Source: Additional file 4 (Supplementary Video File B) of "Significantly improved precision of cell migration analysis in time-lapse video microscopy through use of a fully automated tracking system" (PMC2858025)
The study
The authors film unstained living cells and develop a program that finds each cell, marks its centre and follows it from frame to frame with a Kalman filter; they compare its output with manual point-and-click tracking.

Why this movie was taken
It is the second example of program output on untreated Panc1 human pancreatic cancer cells, imaged in grey by Differential Interference Contrast (DIC), with no fluorescent label. Colours are drawn by the software: each coloured spot marks a tracked cell; a green flashing spot is the program's call of a cell division; a red flashing spot is a track loss or a cell leaving the field. The last frame also shows all tracks as coloured lines. Single panel, 61 frames; the number at top left appears to be a frame count. The paper's recordings were taken every 15 min; that this file keeps that interval is likely but not stated. No scale bar.

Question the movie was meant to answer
How do individual cells move, and does each coloured spot stay with its cell over time?

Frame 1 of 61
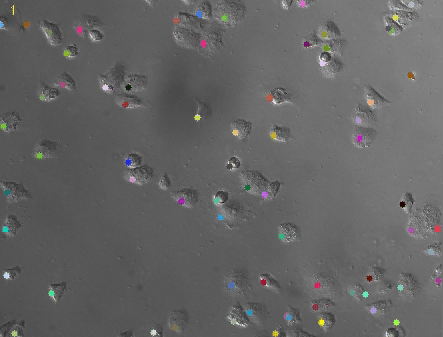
Panc1 cells come from a human pancreatic ductal carcinoma and still grow as adherent, partly epithelial cells. In work on such cells, actin polymerisation pushes out a thin lamella, integrin adhesions grip the substrate, and myosin II pulls the rear forward, while cadherin contacts can hold neighbours together. With no drug and no obvious imposed gradient, the movie probes their basal motility: how far each cell wanders, how long it keeps a direction, and how contact and division interrupt it.

The culture is sparse now, with wide open substrate around single cells and clusters of about two to five, so many cells are free to move while others touch neighbours. Most are spread and granular, and their organelle-rich bodies give the DIC relief. A few taper to a point, including one above the right-hand column of cells, which suggests a front–rear axis, though one frame cannot show direction. Several are compact, bright-rimmed spheres, such as the one resting against a spread pair at centre left; these may be entering mitosis, loosely attached or dying, and only their later behaviour will tell.

Spots often sit at a cell's edge, so they don't mark nuclei. At least two small cells, one teardrop-shaped and one compact, have none, and a few spots lie on debris-sized objects.

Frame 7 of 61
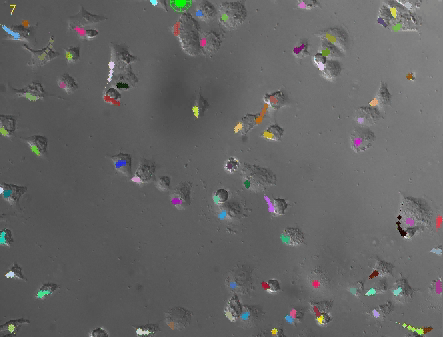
The culture is actively reshaping itself, and its contacts look reversible. At upper left, a compact cell spreads into a branched form with thin processes, as expected when actin-driven protrusions find new adhesions. The rounded cell on the centre-left pair flattens and separates from its partner, so it was probably loosely attached or recently divided rather than dying. Near the centre, the small cell beside the large spread one pulls away and becomes more compact. At far right, a small cell crawls down its large neighbour's flank but stays in contact.

Conversely, an elongated cell below the upper-left cluster rounds up late in the interval; mitotic entry or lost adhesion could explain this. Another central sphere stays put with a roughening surface, perhaps blebbing.

The division calls fall at the field edges without visible cleavage, so cells entering view may explain them. One track crosses bare substrate between two cells, suggesting an identity switch rather than migration.

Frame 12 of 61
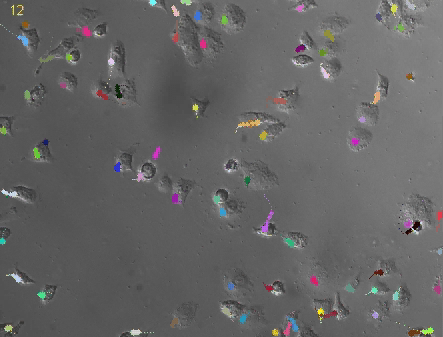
Rounding here proves reversible in at least one cell. The sphere beneath the upper-left cluster stays round until about frame 9, then spreads as a flat cell beside its neighbour with no visible cleavage, so temporary loss of adhesion now fits better than mitosis. In contrast, a spread cell in the centre-left row rounds up between frames 9 and 10 and stays smooth and spherical. It is a better candidate for mitotic entry, when adhesions are reduced and cortical tension rises, but no daughters are visible yet.

The branched upper-left cell elongates into a spindle toward a compact neighbour, which rounds beside it, then bends as its trailing process shifts; contact need not have caused the rounding. Near the centre, one cell stretches alongside its neighbour, while another crawls down over open substrate.

None of the new division calls shows cleavage. One is at the top edge, and another puts a second spot on a single cell. The third falls on bare substrate just beside the centre-left cell, one frame before it rounds, and leaves an extra spot there. In the upper-right cluster, a small rounded cell apparently pulls away while its spot stays with a neighbour.

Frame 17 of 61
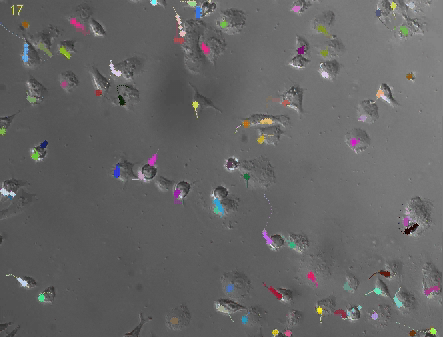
Cells keep switching between spread, migrating and rounded states, probably by changing the balance between adhesion and cortical contraction. At upper left, the long process of the branched cell retracts and its body broadens by about frame 14, while the compact neighbour flattens again, so that cell's rounding was reversible too. The small central cell barely translocates yet extends a long process late in the interval, showing that protrusion alone need not move the body. Near the left edge, a spread cell contracts by frames 14–15 into a compact, grainy, bright-rimmed body; lost adhesion or early death could explain it.

The mobile cell below centre crosses to a spread neighbour and rounds beside it around frames 15–17; contact or pre-mitotic rounding could explain this. In the centre-left row, the smooth sphere remains undivided and the cell farther down the row rounds too. Mitosis remains possible for both, but neither shows cleavage.

Neither division call shows convincing daughters: one marks a large cell entering at the right edge, and the other lies beside a spindle cell that later becomes compact. On the central stacked pair, the sphere and its spread neighbour exchange spots although the sphere itself stayed put.

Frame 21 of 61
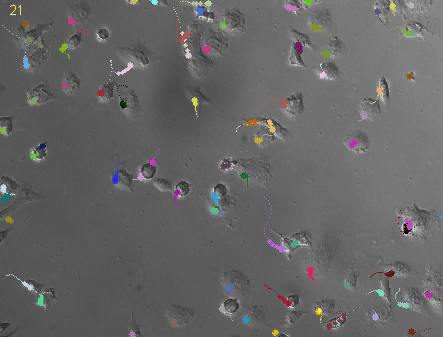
Rounding and respreading continue in different cells at once, each apparently on its own schedule. The mobile cell below centre respreads within a frame or two and stretches processes along its neighbour, so its rounding was temporary rather than mitotic. The bright-rimmed small cell beside the large central one also lengthens against it. Conversely, the spindle next to the upper-left cluster becomes a sphere by frame 19, and a spread cell near the bottom centre, already compacting at frame 18, does so by frame 21; both are fresh mitotic candidates.

The two centre-left spheres remain undivided. If frames are 15 min apart, the first has been round for nearly three hours. HeLa cells take about an hour from prophase to anaphase (PMC3180452), so delayed mitosis or weak adhesion now deserves more weight.

The small central cell withdraws its long process while its body barely moves, suggesting the protrusion failed to establish lasting traction.

None of the new division calls shows cleavage; they lie at field edges, and one leaves a spot on bare substrate.

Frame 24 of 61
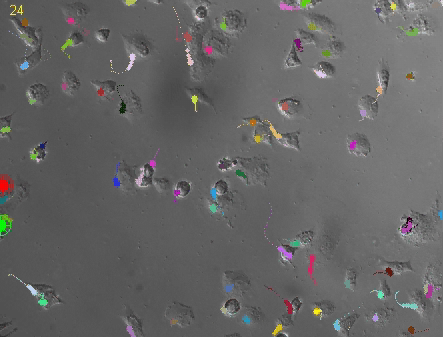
The first centre-left sphere now divides, giving the movie its first convincing cytokinesis. It is a single smooth sphere through frame 22, and by frame 23 a furrow separates two compact lobes that stay pressed together at frame 24. An actomyosin ring probably drives this pinching, completed within one frame interval. This corrects my leaning toward weak adhesion: the rounding led into mitosis and, if frames are 15 min apart, was slow, lasting about three hours. The program makes no division call at the furrow; two spots already sat on the undivided sphere, one of them created by the early call made just before it rounded, so each daughter seems to inherit one. The green call at the left edge again shows no cleavage.

Rounding still has more than one outcome. The sphere beside the upper-left cluster becomes angular without dividing, suggesting renewed adhesion, while the second sphere in the row stays round. Near the top centre, a newly smooth, round cell is left without a spot after a track-loss flash.

The elongated cell in the central trio extends away from its partners and broadens at its front, consistent with lamella-driven migration.

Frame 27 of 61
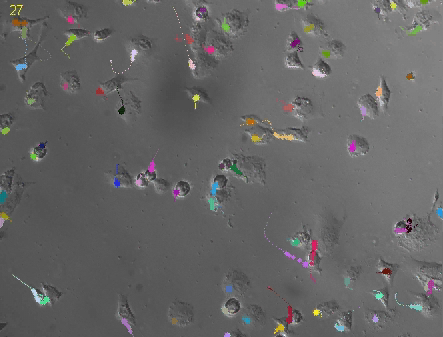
The two daughters of the centre-left division stay rounded and touching through frame 27. The cleft between them deepens and their axis tilts, but neither spreads visibly, so they have probably not yet rebuilt strong substrate adhesions. The second sphere in that row and the sphere near the bottom centre remain round and undivided.

Elsewhere motility dominates. The unspotted former sphere at upper left lengthens into a spindle, confirming that its rounding was reversible. Below centre, the mobile cell becomes compact, then passes beneath its neighbour and emerges on the other side within about two frames, so that contact did not hold it. A very thin, broad cell that started well below this pair has crawled up alongside it, so a flat shape does not prevent travel. By contrast, the central trio's elongated cell stretches but keeps its rear against its partner. Another cell sends a long process over its flat neighbour, probably establishing a new front, while its spot trails at the opposite end.

The top-centre division call shows no cleavage; it gives the previously unspotted round cell a new spot. The mobile cell's arrival beside another spot now risks an identity swap.

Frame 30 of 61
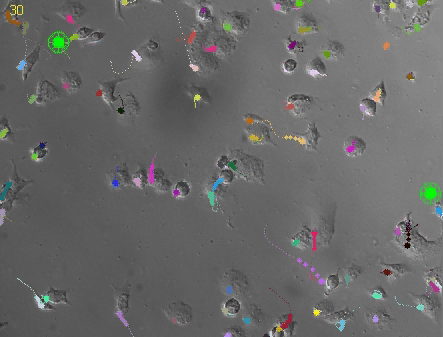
The central trio's elongated cell completes a migration step. Its front spreads into a broad, ruffled lamella while its tail shortens and, by frame 30, pulls clear of its partner. Contraction has probably broken the rear adhesions and the cell–cell contact. At frame 29 the cell above reaches a tapered process toward this front, then withdraws it; a brief contact is possible but not clear.

The centre-left daughters lose their rounded, bright-rimmed form and flatten by frames 29–30, as expected when post-mitotic cells rebuild substrate adhesions. The second sphere in that row and the one near the bottom centre stay undivided. Two more cells round almost together: in the upper-right cluster, an angular unspotted cell does so within one frame, and in the column below it a spread cell draws in and is nearly spherical by frame 30. Both are new mitotic candidates.

Below centre, the mobile cell keeps moving away and becomes compact, with a spot following it.

The division calls again show no cleavage. The two cells beside the upper-left call were separate at frame 27 and have converged, and the upper-right call leaves a spot on bare substrate.

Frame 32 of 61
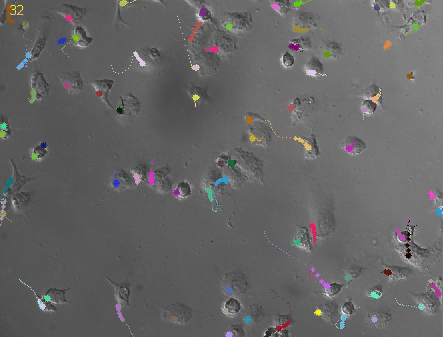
Protrusions are now turning over faster than the cell bodies move, so shape change need not mean net migration. In the upper-left cluster, one cell reaches a pointed process to its neighbour at frame 31 and has withdrawn it by frame 32. The angular cell beside them loses its downward tail, stretches sideways, then extends a tail again toward the adjacent cell. Actin-driven probing with short-lived adhesions probably explains both. The central trio's former migrant narrows its broad lamella with little further travel, so its migration step has slowed.

Rounding is again desynchronised. A spread cell in the lower-right pair compacts and becomes a sphere by frame 32, a new mitotic candidate. The sphere of the central stacked pair, round since the first frame, now flattens below the large central cell without visible division. At 15 min per frame it was round for over seven hours, so even very long rounding can be reversed, by regained adhesion or exit from a failed mitosis. The unspotted upper-right sphere turns teardrop-shaped, weakening the mitotic reading. The centre-left and bottom-centre spheres remain undivided.

The converged upper-left pair compacts together while its new spot stays on bare substrate. The left-edge division call only adds a second spot, without cleavage.

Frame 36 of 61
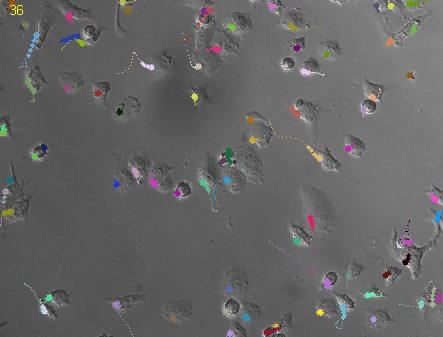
Cell tension is now reshaping anchored cells as much as it moves them. In the lower right, the broad, flat cell, whose upper margin has curved inward since about frame 30, draws in its lamella from frame 34 and is left with a long curved arm reaching the right-edge cell and a tapering lower process. Its inward-curving edges suggest actomyosin contraction between adhesions that still hold; the arm could also be a cell–cell contact under tension.

The central trio's former migrant resumes travel in roughly the same direction, so its slowing was a pause. The lower-left spindle instead turns its long axis nearly sideways, probably by replacing its old front.

The lower-right pair's sphere lengthens again without dividing, which argues against mitosis. The mobile cell rounds up by frame 34, and one of the converged upper-left pair does so by frame 36. The unspotted upper-right cell is a smooth sphere again from frame 33, and the one in the column below it stays round. Like the centre-left and bottom-centre spheres, both remain undivided.

The top-edge division call shows no cleavage and adds a spot beside a spindle. At upper right, an extending cell reaches the spot stranded on bare substrate.

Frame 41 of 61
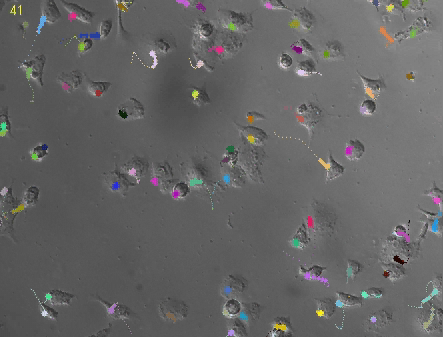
Contacts between cells are being released, and retraction again proves reversible. In the lower right, the cell that had drawn in its lamella spreads back into a broad sheet by about frame 39; its curved arm then thins and appears to lose the right-edge cell by frame 41, so renewed protrusion probably replaced the tension across that link. At the left edge, one cell pulls out of the cluster, stretches, then compacts, with a spot lagging behind it. The upper-left pair also separates, with no furrow seen, which argues for parted neighbours rather than division.

The mobile cell flattens from frame 38 and extends opposing processes, so this rounding too was not mitotic. The angular upper-left cell swaps processes almost every frame while its body barely travels, suggesting short-lived adhesions.

The centre-left and bottom-centre spheres stay round. At 15 min per frame that is at least five hours, making arrested mitosis or poor adhesion likelier than normal mitosis. In other cells, partial loss of adhesion makes interphase cells contract and round much as mitotic cells do (PMC10165398), so shape alone cannot decide. The top-edge division call shows no cleavage, and the upper-left stranded spot remains on bare substrate.

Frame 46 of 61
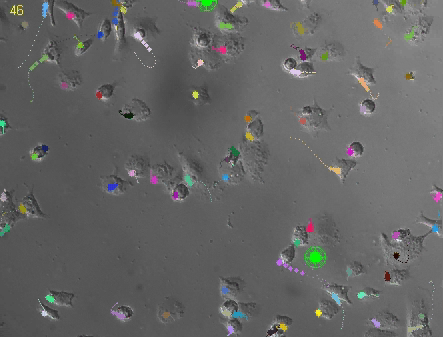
The cells are changing direction and remaking contacts, so motility here is strong but not very persistent. The mobile cell below centre draws in both processes within one frame, stays compact through frame 44, then lengthens toward the pair above and reaches its lower cell by frames 45–46. Withdrawing old protrusions before a new front forms may be how it reorients. In the upper-left region a thin, veil-like cell has turned back, with its lamella now at the opposite side; its spot follows and leaves a U-shaped track.

In the lower right, the broad cell rejoins its right-edge neighbour by about frame 45, with inward-curving margins suggesting renewed tension; its apparent release was temporary. The left-edge compact cell respreads, while the angular upper-left cell and the lower-left spindle become compact. Beside the trio's former migrant, a long-spread cell rounds into a smooth sphere by about frame 43. At upper right, an angular cell pulls away from the sphere below it.

The centre-left sphere remains undivided; the bottom-centre one looks less smooth, without a clear furrow. The latest division calls show no cleavage, and the one near the mobile cell marks bare substrate.

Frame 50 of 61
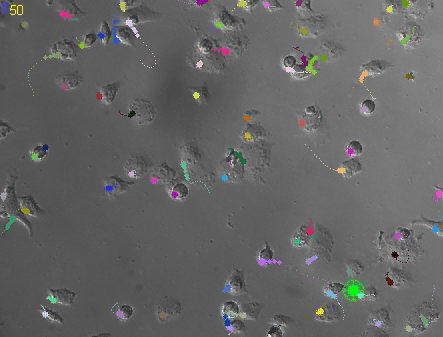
Contact-making here remains brief, and cells soon leave the neighbours they reach. The mobile cell below centre parts from the pair's lower cell by frame 47 and crawls away with a pointed process trailing back toward it at frame 48. That process is gone by frame 49, when the body rounds, and a short point returns at frame 50. This fits a rear that releases, and probably adhesions that never mature; weak cadherin contact is possible too. In the upper left, a process spans to the next cell at frame 48 and is withdrawn by frame 49.

Even very thin cells are travelling. The broad sheet beside that pair is sliding back the way it came, and another thin cell draws upward from the centre-left sphere. The lower-right broad cell respreads, and its link to the right-edge cell again appears lost, so tension there comes and goes. The central trio's former migrant loses its tail and compacts beside a sphere.

The centre-left and bottom-centre spheres remain undivided. None of the new division calls shows cleavage, including one on the bottom-centre sphere. At the left edge, a lost track leaves a cell still present, while a stranded spot drifts over bare substrate, registering false movement.

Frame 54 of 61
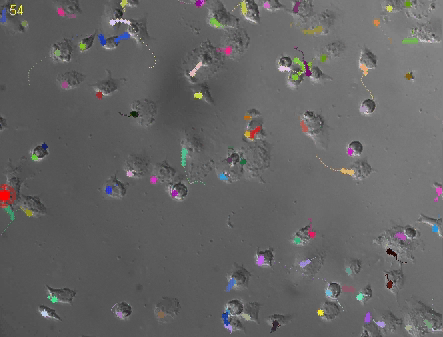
The Panc1 cells keep exchanging neighbours, and even a very flat cell can move as a whole. In the pair below centre, the thin, spread cell slides out from beside its compact partner between frames 51 and 54 and keeps its broad sheet form. The partner stays behind, so their contact did not hold them together. Lamella-driven crawling with weak adhesion to the partner probably explains this.

At the upper centre, the small sphere that had long sat on a flat cell loses its round outline between frames 52 and 53, leaving a dark knot within one broad, granular body that now extends a lamella away from the cluster. The sphere may have respread over its host, collapsed and died, or been taken in; DIC cannot tell.

The mobile cell has paused: it becomes compact around frame 52, then turns angular by frames 53–54, as if regaining adhesions. Nearby, an elongated cell rounds into a sphere by frame 53, a new mitotic candidate. To the upper right, the angular cell turns its long axis upright and shifts farther from the sphere below.

The centre-left and bottom-centre spheres remain undivided, and no new division call shows cleavage. The migrating flat cell reaches a spot stranded on bare substrate, so it may gain that track by chance.

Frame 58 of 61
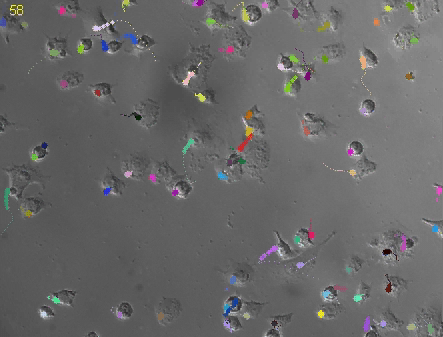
Traction and contraction are pulling cells into new shapes, and the mobile cell below centre resumes its journey. It leaves its compact state by frame 55, crosses toward the cell above the flat migrant, and by frame 58 is a wedge with a long pointed process; renewed actin-driven protrusion probably restored its traction. At frame 58 a long thin arm runs from the flat migrant's upper edge back along the path it came by, while its granular sheet still lies below the mobile cell. The arm is probably a stretched rear, still held at its tip as the sheet moves on.

At the left edge, a cell spreads into a broad sheet with an inward-curved margin near its neighbour. The angular upper-left cell again alternates between branched and compact shapes with little travel.

A top-centre cell becomes a smooth sphere, a new mitotic candidate; the recent sphere below centre remains undivided. The centre-left row's long-rounded cell now seems to extend angular margins, favouring poor adhesion over mitotic arrest.

The mobile cell's spot lags behind it, and one central spot slides toward a flat neighbour, suggesting track slippage.

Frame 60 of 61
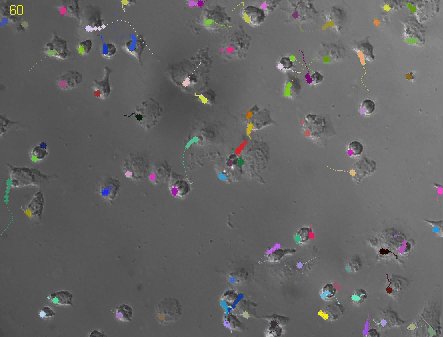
The cells are rebuilding their polarity, replacing protrusions within one or two frames while their bodies travel little. Below centre, the mobile cell loses its upright process by frame 59 and carries one along its flat neighbour instead, then shortens it by frame 60. That neighbour's long arm disappears over the same first step, leaving only a small remnant where its tip had been, while the thin, broad sheet spreads on beneath the mobile cell. The arm's tip adhesion probably gave way under actomyosin tension, as a trailing edge does when it releases.

Below the upper-left cluster, a small cell replaces its downward tail with a lengthening upward process. At the left edge, the broad cell draws away from its lower neighbour, which elongates. In the upper-right cluster, a small cell moves outward and becomes compact, and in the upper-left row another rounds into a sphere by frame 60.

The top-centre sphere broadens without a furrow, weakening its mitotic reading, while a lower-right cell newly rounds. The centre-left row's long-rounded cell spreads no further, so the angular margins I noted were weak evidence against mitotic arrest.

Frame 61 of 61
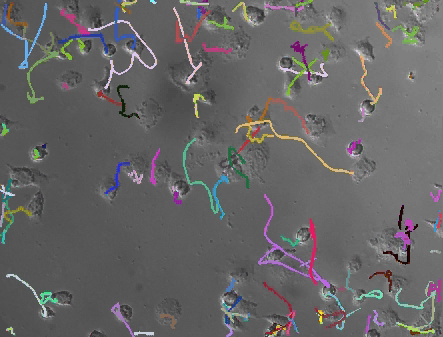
The Panc1 cells show no new behaviour here, because this frame repeats the previous image with the tracks drawn over it. What it adds is the tracks, which suggest a population where strong and weak travel coexist. The central trio's former migrant has the clearest long run: its track wanders locally, then runs several cell widths to a place beside a sphere, as expected when one lamella stays dominant. Rounded cells, including the centre-left row's undivided sphere and the one in the right-hand column, have short or tangled tracks, consistent with weak traction. The mobile cell's track doubles back, fitting its changes of front. The bend of the looped upper-left track is also real, since it follows a veil-like cell that turned back, although crowding makes its last stretch less certain.

Not every line is migration. Long straight legs, sharp corners and ends on bare substrate probably include the spot slips and identity swaps seen earlier. The two lines from the central stacked pair, for instance, belong to cells that exchanged spots. Only one convincing cytokinesis appeared. The program did not call it at the furrow, but a call beside that cell just before it rounded had already supplied the second daughter's spot.

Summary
Panc1 cells crawl by pushing out actin-driven lamellae, gripping the substrate and contracting the rear. That machinery is inferred from other work; the movie shows shape and movement. From the start, cells alternated between spread, elongated and rounded forms, and many rounded cells respread without dividing (by frames 12, 17, 27 and 41). One sphere in the centre-left row did divide: it rounded at frame 10, furrowed between frames 22 and 23, and its daughters flattened by frames 29–30. The central trio's elongated cell stretched from frame 24, freed its tail by frame 30, paused near frame 32, travelled on by frame 36, and had compacted beside a sphere by frame 50. The mobile cell below centre repeatedly joined and left neighbours, compacting before several changes of direction. Elsewhere protrusions came and went within one or two frames with little travel. Long-rounded cells accumulated: five that rounded between frames 14 and 30 (left edge, centre-left, bottom centre, and two at upper right) were still round and undivided at the end, apart from a brief teardrop shape in one. At the probable 15-min interval that is about 8–12 hours. Long rounding was not always final, since the stacked pair's sphere, round for 30 frames, respread without dividing by frame 32.

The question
The movie answers this partly. Cells move individually and intermittently: some travel several cell widths, some double back, and rounded cells mostly stay put. Broadly spread cells vary; the thin sheet below centre crawled up by about frame 34 and back down by frame 54. Contact rarely holds a moving cell for long. Many spots follow their cells, notably the central trio's migrant, but not all do. Spots slip to or exchange with neighbours (frames 12, 17), cross or remain on bare substrate (frames 7, 32, 50), or are missing from visible cells. No division call I examined showed cleavage at that moment, and the clear division at frames 22–24 was uncalled then, although a call beside that cell at frame 9, just before it rounded, had supplied its second spot. The final frame repeats the previous image with tracks added. Those tracks mix migration with tracking errors, and without manual tracks or a scale bar I cannot give error rates or speeds.

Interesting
First, several cells stay round far longer than mitosis usually lasts (about an hour in HeLa, PMC3180452). Even the cell that divided was round for 13 frames, whereas in the companion untreated Panc1 movie two cells divided within one or two frames of rounding, although another there stayed round for about 50. The cells could be mitotically arrested, poorly adherent or dying; I am confident of the persistence, not the cause. A chromatin reporter with a death dye would separate these, and a gentle wash would test adhesion.

Second, the mobile cell often compacts before setting off on a new front, so rounding may erase old polarity. In other cells, losing some adhesion triggers myosin-driven rounding outside mitosis (PMC10165398). Confidence is low to moderate, since this is mainly one cell and rounding also occurs without travel. Imaging F-actin and paxillin, then partly inhibiting ROCK, would test whether contraction and adhesion loss precede turning.

Third, small rounded cells sit on or against broad, flat neighbours, as in the upper-centre, right-of-centre and lower-right cells at frame 50. The upper-centre sphere lost its outline between frames 52 and 53, leaving a dark knot in one flat body. These could be weakly adherent cells that later respread, dying cells, or cells being engulfed, as in entosis, which occurs in human pancreatic tumours (PMC7452867). DIC cannot tell, so confidence is low. Confocal stacks with membrane and lysosome markers would show whether any are inside.

